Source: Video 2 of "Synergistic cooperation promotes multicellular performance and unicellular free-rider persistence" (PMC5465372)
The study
The authors grew the unicellular budding yeast Kluyveromyces lactis for 60 days, selecting daily for fast sedimentation. Multicellular "snowflake" clusters evolved, in which daughter cells stay attached after division. The study tests how reversible sticking between cells and clusters (flocculation) affects settling.

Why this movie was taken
It is the condition with flocculation left active (Floc+): a dense suspension of K. lactis snowflakes in water plus glucose. A companion movie uses galactose, which blocks the adhesion proteins. The settling chamber is vertical, viewed through a video microscope. Only about 5% of the culture is stained (safranin), so most clusters are not readily visible. Videos were inverted and background-subtracted; stained clusters should therefore appear bright. TrackMate traces show particle position ± 0.5 s; trace colour is relative average velocity (colour key not given). Single panel, about 2.2 x 1.6 mm, played at 2x real speed; source videos were taken at 0.05 s per frame. No printed clock or scale bar. The exact strain is not stated in the caption.

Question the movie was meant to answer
How do individual snowflake clusters move, in speed and relative to their neighbours, as they settle in this medium?

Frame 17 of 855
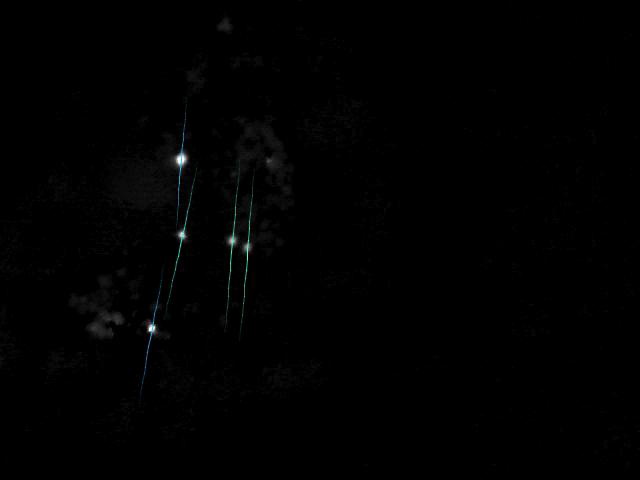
Each moving particle here is a K. lactis snowflake cluster, a group of cells held together because daughters stay attached to their mothers after division. A second, reversible bond can join separate clusters: surface adhesins that probably bind sugars on neighbouring walls, which would explain why free galactose blocks them. Glucose leaves them active, so the experiment asks whether clusters sink independently or as larger flocs, which should fall faster because weight grows more steeply with size than drag does.

The suspension is already settling in a coordinated way. Five stained clusters follow nearly parallel, near-vertical paths, presumably downward, though one frame cannot show direction. Their one-second traces span roughly 0.5–0.6 mm, several hundred micrometres per second, whereas a lone yeast cell typically sinks only a few. The two side-by-side clusters have almost matching paths, while the uppermost and lowermost have shorter ones, so speeds differ by about a sixth. Such matching would fit membership of one floc, but fluid dragged along by a dense suspension could also carry unattached neighbours together. The faint patches nearby are probably unstained or out-of-focus clusters; with about 95% of the culture unstained, dark areas need not be empty. Whether spacing persists will help test attachment.

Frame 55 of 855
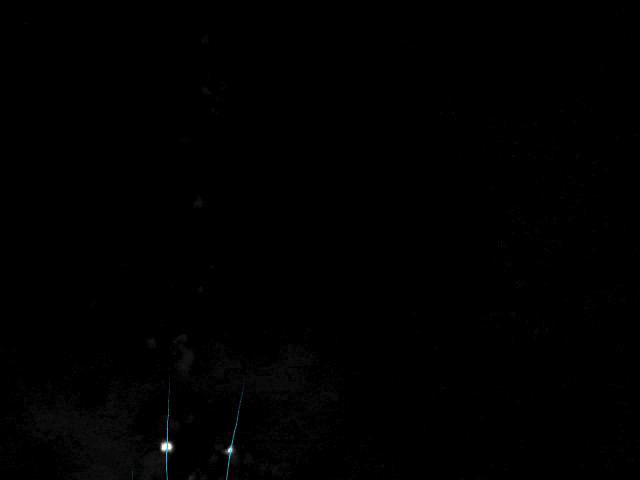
The snowflakes sink as a loose convoy, now confirmed as downward, in which each keeps its own pace. The close pair was fastest and held its spacing (about 55 µm) and orientation until leaving below, as expected if adhesins join them in one floc, though shared flow remains possible. The leading cluster fell about a fifth more slowly, so the one behind gained on it.

A sixth stained cluster, riding within a faint clump that is probably unstained floc-mates, sank level with the brightest cluster. Yet the gap between them narrowed from about 300 to 215 µm, so matched speed here does not mean rigid attachment; fluid drawn along by the group probably couples them.

A small faint cluster trailing behind supports this: its speed dropped from roughly 70% to 50% of the brightest cluster's as it fell behind. It probably lost the help of the group's wake. Size and flow may therefore both add to settling speed, and adhesion's share needs the galactose comparison.

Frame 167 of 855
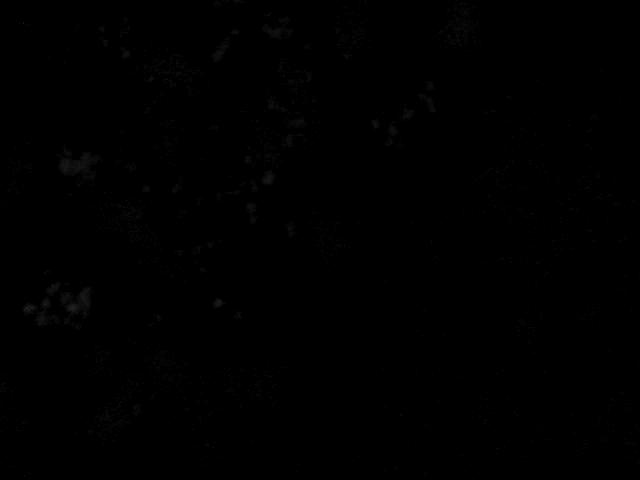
After the first convoy sank out of view, a second, largely unstained group followed, so cells arrive in uneven waves rather than as a uniform rain. In the gap between them, the faint straggler sank almost alone at only about 190–225 µm/s, less than half the convoy's pace. That fits a small cluster that has lost the help of company, although it may simply be lighter. No tracked stained cluster remains, and the faint bodies can be matched only by position and shape.

Over about a second, the largest clump, a lumpy mass roughly 0.2 mm wide that is probably several snowflakes held by active adhesins, fell about 0.5 mm. The smaller clump above it fell about 0.4 mm, and their gap widened from about 420 to 485 µm. A compact small cluster, initially about 90 µm ahead, also fell about 0.4 mm, and the large clump drew level. This supports bigger aggregates sinking faster, though their density and local flow also matter.

Both clumps drifted sideways by about 0.1 mm, away from the nearly straight-falling small cluster. Shared fluid motion could steer them together without bonds between them. The large clump now looks more open, but rotation or focus could explain this as well as loosening.

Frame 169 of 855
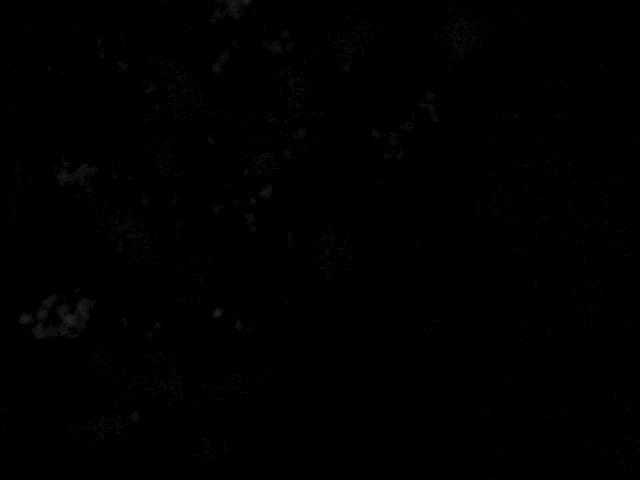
The suspension keeps sinking as a group. Over this very short interval, large and small bodies fell almost the same distance, about 30–40 µm. The compact small cluster kept pace with the large clump, whose earlier advantage of about a fifth would amount to only several micrometres here, so its faster sinking is neither confirmed nor ruled out.

The large clump's lobes moved down together and kept their arrangement around an open centre, as expected if adhesins or mother–daughter attachments hold it together. This gives no sign of further loosening, though the interval is too short to exclude slow rearrangement. A string of small clusters far to its side also held its spacing, but unattached clusters carried by shared flow would do the same.

Another clump entered from above, so the uneven supply of cells continues.

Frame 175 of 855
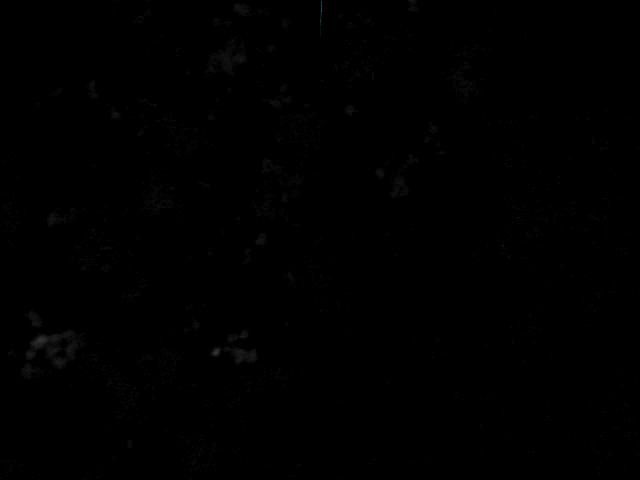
Settling speed now follows position within the group more than cluster size. If each frame is 0.05 s, the large clump and the compact small cluster both sank about 125–140 µm in 0.3 s, roughly 440 µm/s. Several small clusters higher up fell about 150–170 µm, and the ragged clump that entered last fell nearly 200 µm, so these followers are gaining. This weakens the earlier suggestion that bigger aggregates simply sink faster. Followers probably ride in fluid already drawn down by those ahead, although depth in the chamber and density could also matter.

The large clump's lobes no longer keep the fixed arrangement noted before: one now sits apart below, and another body has appeared above. Beside the compact cluster, a lobed mass has become visible and sinks at its pace. Because these changes took only a few frames, tumbling or coming into focus is likelier than adhesins breaking or forming bonds.

A new trace at the top probably marks the upcoming path of the next stained snowflake, which is not yet visible itself.

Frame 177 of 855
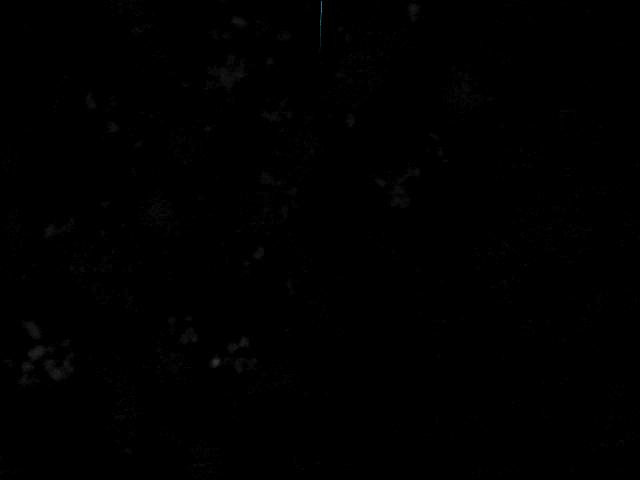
The snowflakes keep sinking in a shared stream, but the pace now varies across the group. Over this short step the large clump and compact small cluster again fell about equally, roughly 35 µm, while the ragged clump behind them fell nearer 50 µm. Several followers on the opposite side managed only about 30–40 µm, so the earlier statement that followers are gaining needs narrowing: it holds for part of the group, probably where clusters ride the same downward current, although such short displacements are uncertain.

The large clump's main lobes, including the body above it, descended together and shifted slightly sideways as a unit. That fits attached snowflakes, but common flow would also do this. One flank faded, while a three-lobed cluster nearby sharpened from a faint smudge. Such rapid changes are probably rotation or movement through focus, not adhesins letting go.

The new trace lengthened downward by about 45 µm, consistent with the next stained snowflake approaching at a similar pace, though it remains unseen.

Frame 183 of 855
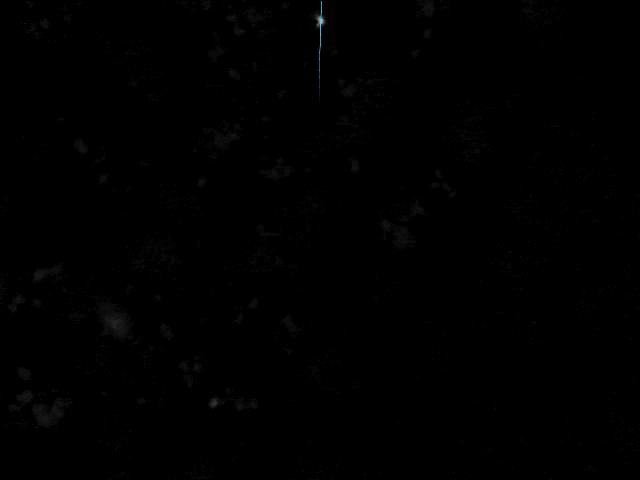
The next stained snowflake has now arrived, just where its trace predicted. Judging from that trace, it sinks at roughly 550–600 µm/s, somewhat faster than the unstained clusters ahead. Over the same interval (about 0.3 s), the large clump, compact cluster and three-lobed cluster all fell about 140–150 µm. The ragged clump behind them fell about 220 µm, so its lead in speed has lasted through several steps and is probably real. Because the larger clump moves more slowly, local downward flow or denser cell packing is likelier than size to explain it.

A diffuse, oblique band above the large clump became a compact mass about 0.1 mm across as it descended. Neighbouring bodies shift relative to one another by only tens of micrometres in this time, so a floc probably moved into focus or turned, rather than being newly assembled by adhesins. The large clump's main lobes and the body above it stayed close together, which fits attachment but does not prove it.

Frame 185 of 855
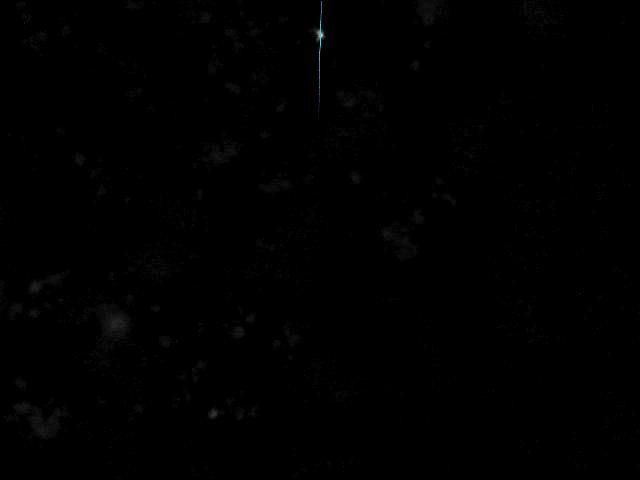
The snowflakes keep sinking as a stream whose layers move at different speeds. Over about 0.1 s the large clump and compact cluster each fell roughly 35 µm, whereas the ragged clump behind them and the stained snowflake fell nearer 50 µm. These followers are at different distances from the clumps ahead, so a broad downward current probably helps them, although short steps are imprecise.

The compact mass above the large clump is the exception. It became rounder while its centre of contrast moved only about 10–15 µm and its lower edge hardly at all, although neighbours on every side fell 30–45 µm. A floc could hardly stop in water moving with its neighbours, so it probably tumbled or passed through focus, showing a different part. That supports the earlier view that it was not newly assembled. The nearby three-lobed cluster also faded to scattered bodies, again too quickly to be read as adhesins letting go.

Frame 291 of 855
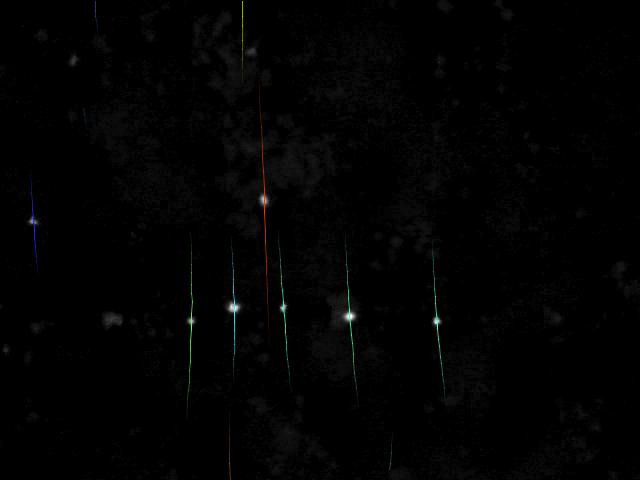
A denser wave of snowflakes has arrived, and its clusters sink at very different rates. If each frame is 0.05 s, a rank of five stained clusters falls at about 500–680 µm/s, a lone one off to the side at about 390, and one behind the rank at about 1,000. The path of that fast cluster runs between two rank members. Two others, at about 870, have already gone ahead, one widening its lead over a rank member from about 265 to 650 µm. So a broad shared current, suggested earlier, cannot set every speed. The fast cluster borders a broad faint mass, so it may ride in a large, mostly unstained floc, although depth in the chamber could also matter.

The rank is not one rigid floc: one member went from almost 100 µm above its neighbour to 45 µm below it.

Before this wave, pairs on either side drifted outward at about 100–135 µm/s while keeping their pace of roughly 620–690. A single cluster between them sank almost straight and slowed from about 590 to 480. The outward drift fits moving water, probably displaced by the descending mass; why only the middle cluster slowed is unclear.

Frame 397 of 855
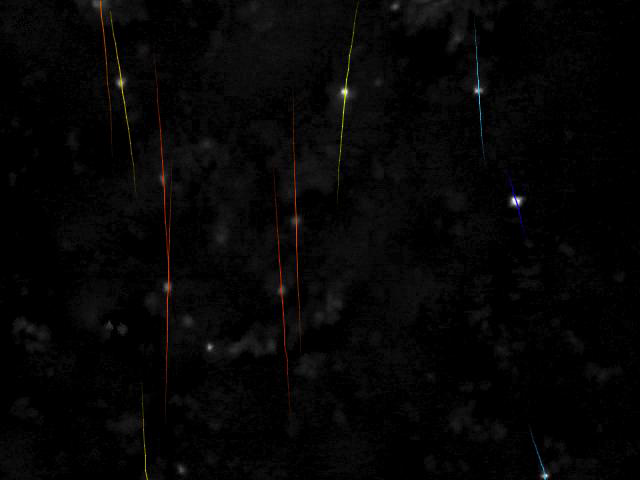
The snowflakes now sink in pulses, with fast streams beside much slower clusters. The earlier fast cluster fell past a rank member. In the next wave, four close bodies kept their arrangement, with gaps of about 40, 65 and 100 µm, while falling about 1.5 mm at roughly 740 µm/s, fitting one floc. An adjacent cluster, at about 550, dropped behind. The zigzag trace there is probably tracking confusion between close bodies. Elsewhere in the wave some separate clusters held their pace and others slowed by about 15%, so they were not all carried by one current.

The fastest stream followed. Two stained clusters beside a broad, faint mass each fell about 900 µm in 0.9 s, nearly level, while their sideways gap widened from about 310 to 390 µm. They are therefore not rigidly joined; dense, mostly unstained company probably drags them down together.

The brightest cluster, off to the side, fell only about 280 µm. It slowed by about a quarter and another, nearly 1 mm below, by about a third, both drifting outward. Displaced water could oppose them, but the lower one had begun slowing before the stream came into view, so that explanation is only partial.

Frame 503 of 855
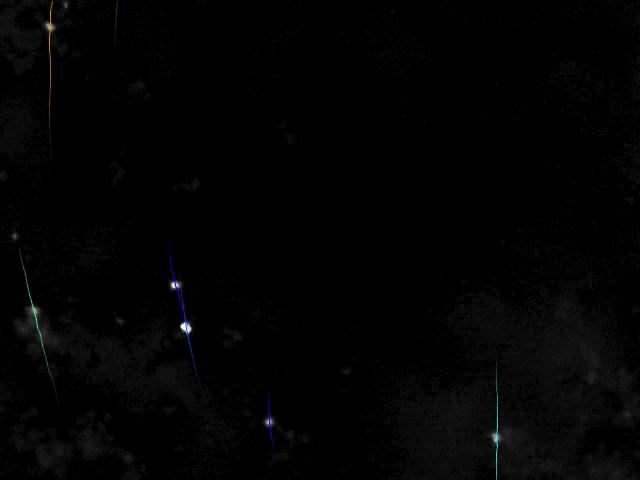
The dense stream has sunk past, and the snowflakes left in the sparser water behind it fall slowly, so speed still depends strongly on company. At its peak, a close pair in the stream held its roughly 95 µm spacing while falling at about 950 µm/s, as expected of one floc. Later stream members fell at about 610–700. In the cleared middle, three stained clusters managed only about 280–410.

Two of these entered almost level and about 75 µm apart. The brighter one passed its companion, coming within about 50 µm, and then drew ahead to about 135 µm. Adhesins therefore did not hold them rigidly together. The brighter one is probably larger or denser, so cluster properties do seem to matter once the crowd thins.

The brightest cluster and the faint one that overtook it first drifted outward, then together inward after the densest part of the stream passed. This reversal supports displaced water, probably refilling behind the sinking mass. A cluster amid faint clumps at the upper edge, its trace implying almost 900 µm/s, suggests another pulse.

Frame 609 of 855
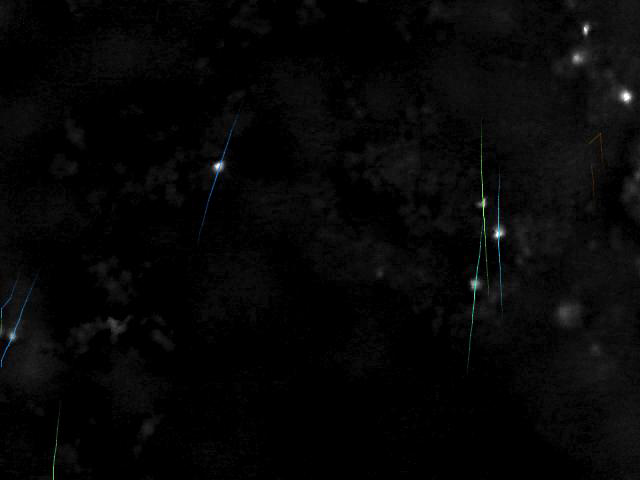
The predicted pulse arrived and showed that sinking snowflakes move the water around them. Its stained clusters fell at about 780–960 µm/s. Meanwhile, the last member of the slow pair dropped from about 360 to only 120 µm/s, drifting outward and then slightly back. Water displaced by the pulse probably opposed it, then began refilling behind.

Two followers then slanted steeply toward the pulse's path and sped up, from about 380–430 to about 690–780 µm/s, probably drawn by that refilling. Their separation grew from about 90 to 280 µm, so no rigid floc joined them. Behind them, a granular, mostly unstained mass about 0.4 mm wide stayed coherent while falling at about 800 µm/s, as expected of a large floc.

Later, two side-by-side pairs kept spacings of about 165 and 65 µm while falling at roughly 640–730 and 410–520 µm/s. This fits adhesin-linked groups, although local flow could pair them too. Three newer neighbours on the opposite side fell at about 490–720 µm/s and changed spacing, so proximity alone does not mean attachment.

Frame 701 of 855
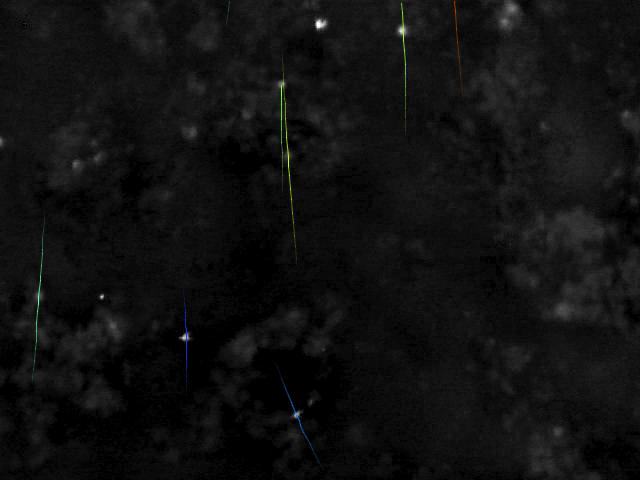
The snowflakes keep sinking in pulses, and fast columns come and go along both flanks. Stained clusters fell at about 880–1,120 µm/s along one flank and about 780–1,030 along the other; a still faster group, reaching about 1,200, then followed on the first flank. Beside the second column, the brightest cluster slowed from about 540 to 320 µm/s. Its drift toward that flank stopped as the dense mass passed, then resumed strongly, again fitting water displaced and then refilling behind.

Two followers slanted into that wake, slowing from about 720 to 540 µm/s while their gap shrank only from about 270 to 230 µm. At that distance, shared flow is as likely as adhesins within a large floc. Between the columns, another two sank at only about 400 µm/s and stayed about 370–390 µm apart, until one veered toward the fastest column's flank and their gap reached about 465 µm. So long-held spacing can occur without rigid attachment.

Faint, mostly unstained clusters now crowd the field, and those entering the middle fall at about 700–800 µm/s, slower than the columns.

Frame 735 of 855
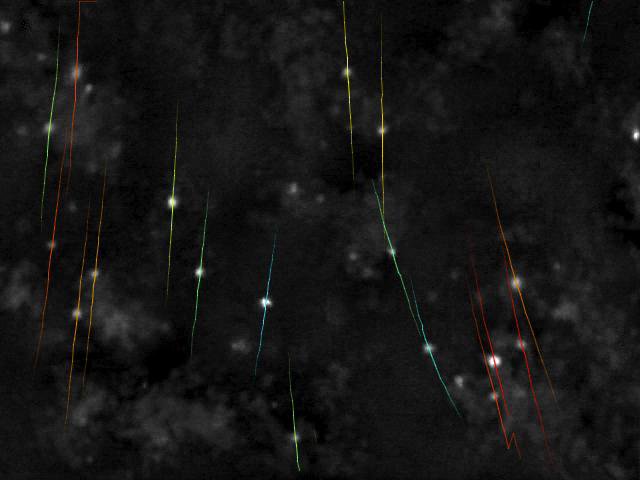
Fast columns run along both flanks, while most of the middle sinks more slowly. Flank clusters recently averaged about 840–1,000 µm/s, against 540–730 between them, although newcomers entering the middle fall at about 830. Clusters all over the field, fast and slow alike, change apparent speed in step by about a fifth from moment to moment; that is probably uneven frame timing, not water movement.

Sideways paths are firmer evidence of flow. A cluster falling straight beside one column veered toward it after a fast member passed, and a follower slants likewise. Middle clusters on the other side drift the opposite way, probably because each column draws in surrounding water.

Within one column, two stained clusters stayed about 140 µm apart, fitting one adhesin-held floc. In the opposite column, one pair closed from about 145 to 120 µm and another spread from about 160 to 215. Fast company therefore does not prove rigid attachment. The zigzags are probably identity swaps between crowded clusters.

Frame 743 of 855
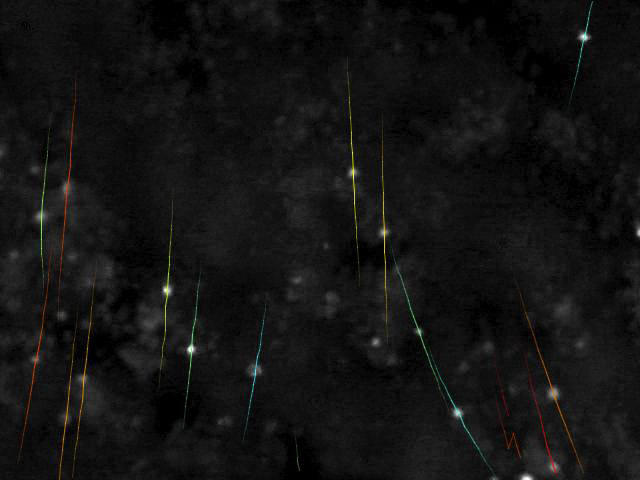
The snowflakes still sink in fast lanes, and newcomers in the middle have almost caught up with them. Two stained clusters there fell about 350 µm, nearly matching the 360–400 µm of the fast flank clusters, while slower neighbours between lanes fell only 220–300 µm. That pair kept about 230 µm apart, far enough that a shared current is as likely as one large floc. A closer flank pair also kept its spacing (about 150 µm), which fits adhesin attachment more readily.

Behind the opposite fast column, two slow clusters slid about 90–105 µm sideways toward its path. Their gap closed from about 355 to 310 µm, so they are not rigidly joined; inflowing water is probably steering both. Within that column, two fast members separated from about 215 to 255 µm.

A stained newcomer entered above that flank, falling at only about 60% of the column's pace and angled inward. Lanes are thus local. Steps remain uneven but shared across the field, so relative speeds are more reliable than absolute ones.

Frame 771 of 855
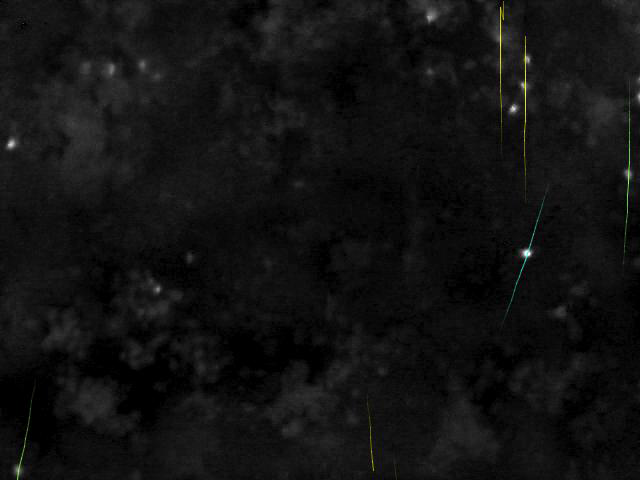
The fast lanes are emptying through the bottom of the field, and their passage shows that a snowflake can lie alongside a large floc without joining it. On one flank, a granular, mostly unstained mass fell with a fast stained cluster that started slightly above a slower neighbour and ended about 250 µm below it. The slower one fell only about 60–65% as far, so it was not rigidly bound to the fast cluster; it may have lain at another depth.

The middle pair held its roughly 225 µm spacing for a further 700 µm, fitting either one floc or a shared current. It fell nearly nine-tenths as far as the fast flank cluster, so the middle kept close to the fast lane.

The bright newcomer fell about 740 µm while sliding 200 µm inward, and an edge cluster outpaced it by about a third. Its sideways path again suggests moving water. New stained groups now enter above both flanks, so supply remains pulsed, while the middle holds mainly faint, probably unstained flocs.

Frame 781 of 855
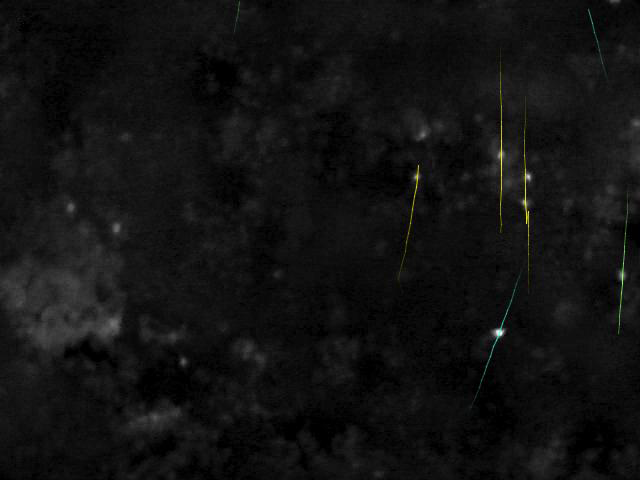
The snowflakes' newest pulse now sinks fastest along one flank, where dense company probably adds downward drag. Two stained clusters there fell about 475–555 µm with a granular, mostly unstained mass roughly 0.4 mm wide. One went from level with its neighbour to about 70 µm below it, so no rigid floc joined them. The mass sharpened within two frames, too abruptly for adhesins to have assembled it; it probably turned or came into focus.

On the opposite flank, three stained clusters fell together with their arrangement almost unchanged, the closest two about 90 µm apart. They are the better candidates for one floc. They caught up with a brighter neighbour that was sinking only about two-thirds as fast and then faded, probably at another depth.

The bright newcomer fell only 270 µm while sliding another 90 µm inward, and the edge cluster beside it fell 350 µm. This supports locally moving water rather than a single settling speed. Slanted traces at the top predict further stained arrivals.

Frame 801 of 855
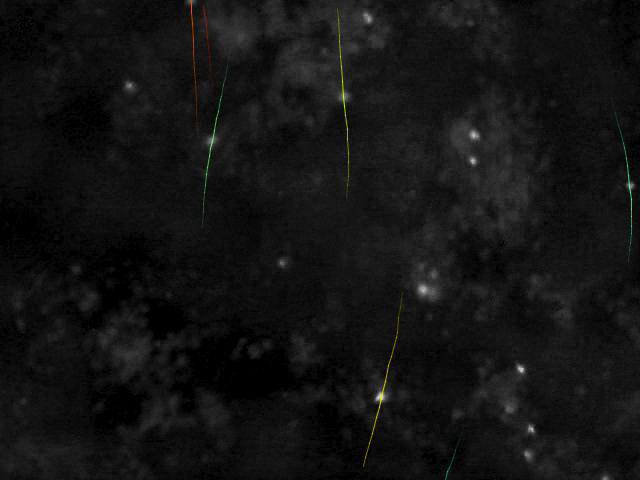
The strongest candidate for one adhesin-held floc has passed a longer test. Its closest stained pair kept about 90 µm apart and stayed aligned while sinking roughly 870 µm. The third member faded, but a lobed, mostly unstained mass appeared in its place and kept level beside the pair. A slight turn or a change of focus would explain this, and shared flow could still mimic attachment.

Behind it, a larger granular mass arrived with a lobed bright cluster at its leading edge. That cluster gained on the pair, falling about 900 µm while the pair fell 695. Crowding or greater floc size could explain its speed. Beside this mass, a lone stained cluster fell only 560 µm and was pushed about 130 µm outward before its path straightened, as expected if the mass displaces water.

The middle cluster's zigzag trace is a tracking swap: an upper cluster closed from about 150 to 110 µm behind a lower one, which then faded. The earlier flank mass has left, and steep traces there predict another fast group.

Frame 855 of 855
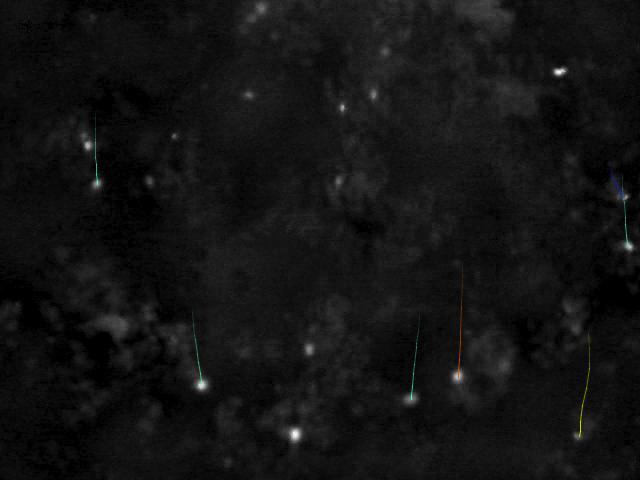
The snowflakes' predicted fast pulse arrived, carrying another strong candidate for one adhesin-held floc. Three close stained clusters, one about 100 µm below the other two, kept their arrangement while sinking roughly 1.2 mm at about 1,200 µm/s, passing slower neighbours. Still, a cluster almost 300 µm to the side nearly matched them, so shared flow probably helps.

Closeness again proved no sure test of attachment: two clusters about 65 µm apart were separated by about 450 µm within a second, whereas an edge pair about 45 µm apart stayed together for about 1 mm. Two other clusters, on either side of the pulse's path, both fell about 1.1 mm. Too distant to be plausibly bound, they drifted together from about 880 to 720 µm apart, as expected if water refills the wake.

At the edge, a slow cluster (about 350 µm/s) slid outward and was overtaken by another falling at about 600. The movie ends with settling still uneven. Attached cells, probable flocs and moving water all seem to contribute, but adhesin's share still needs the galactose comparison.

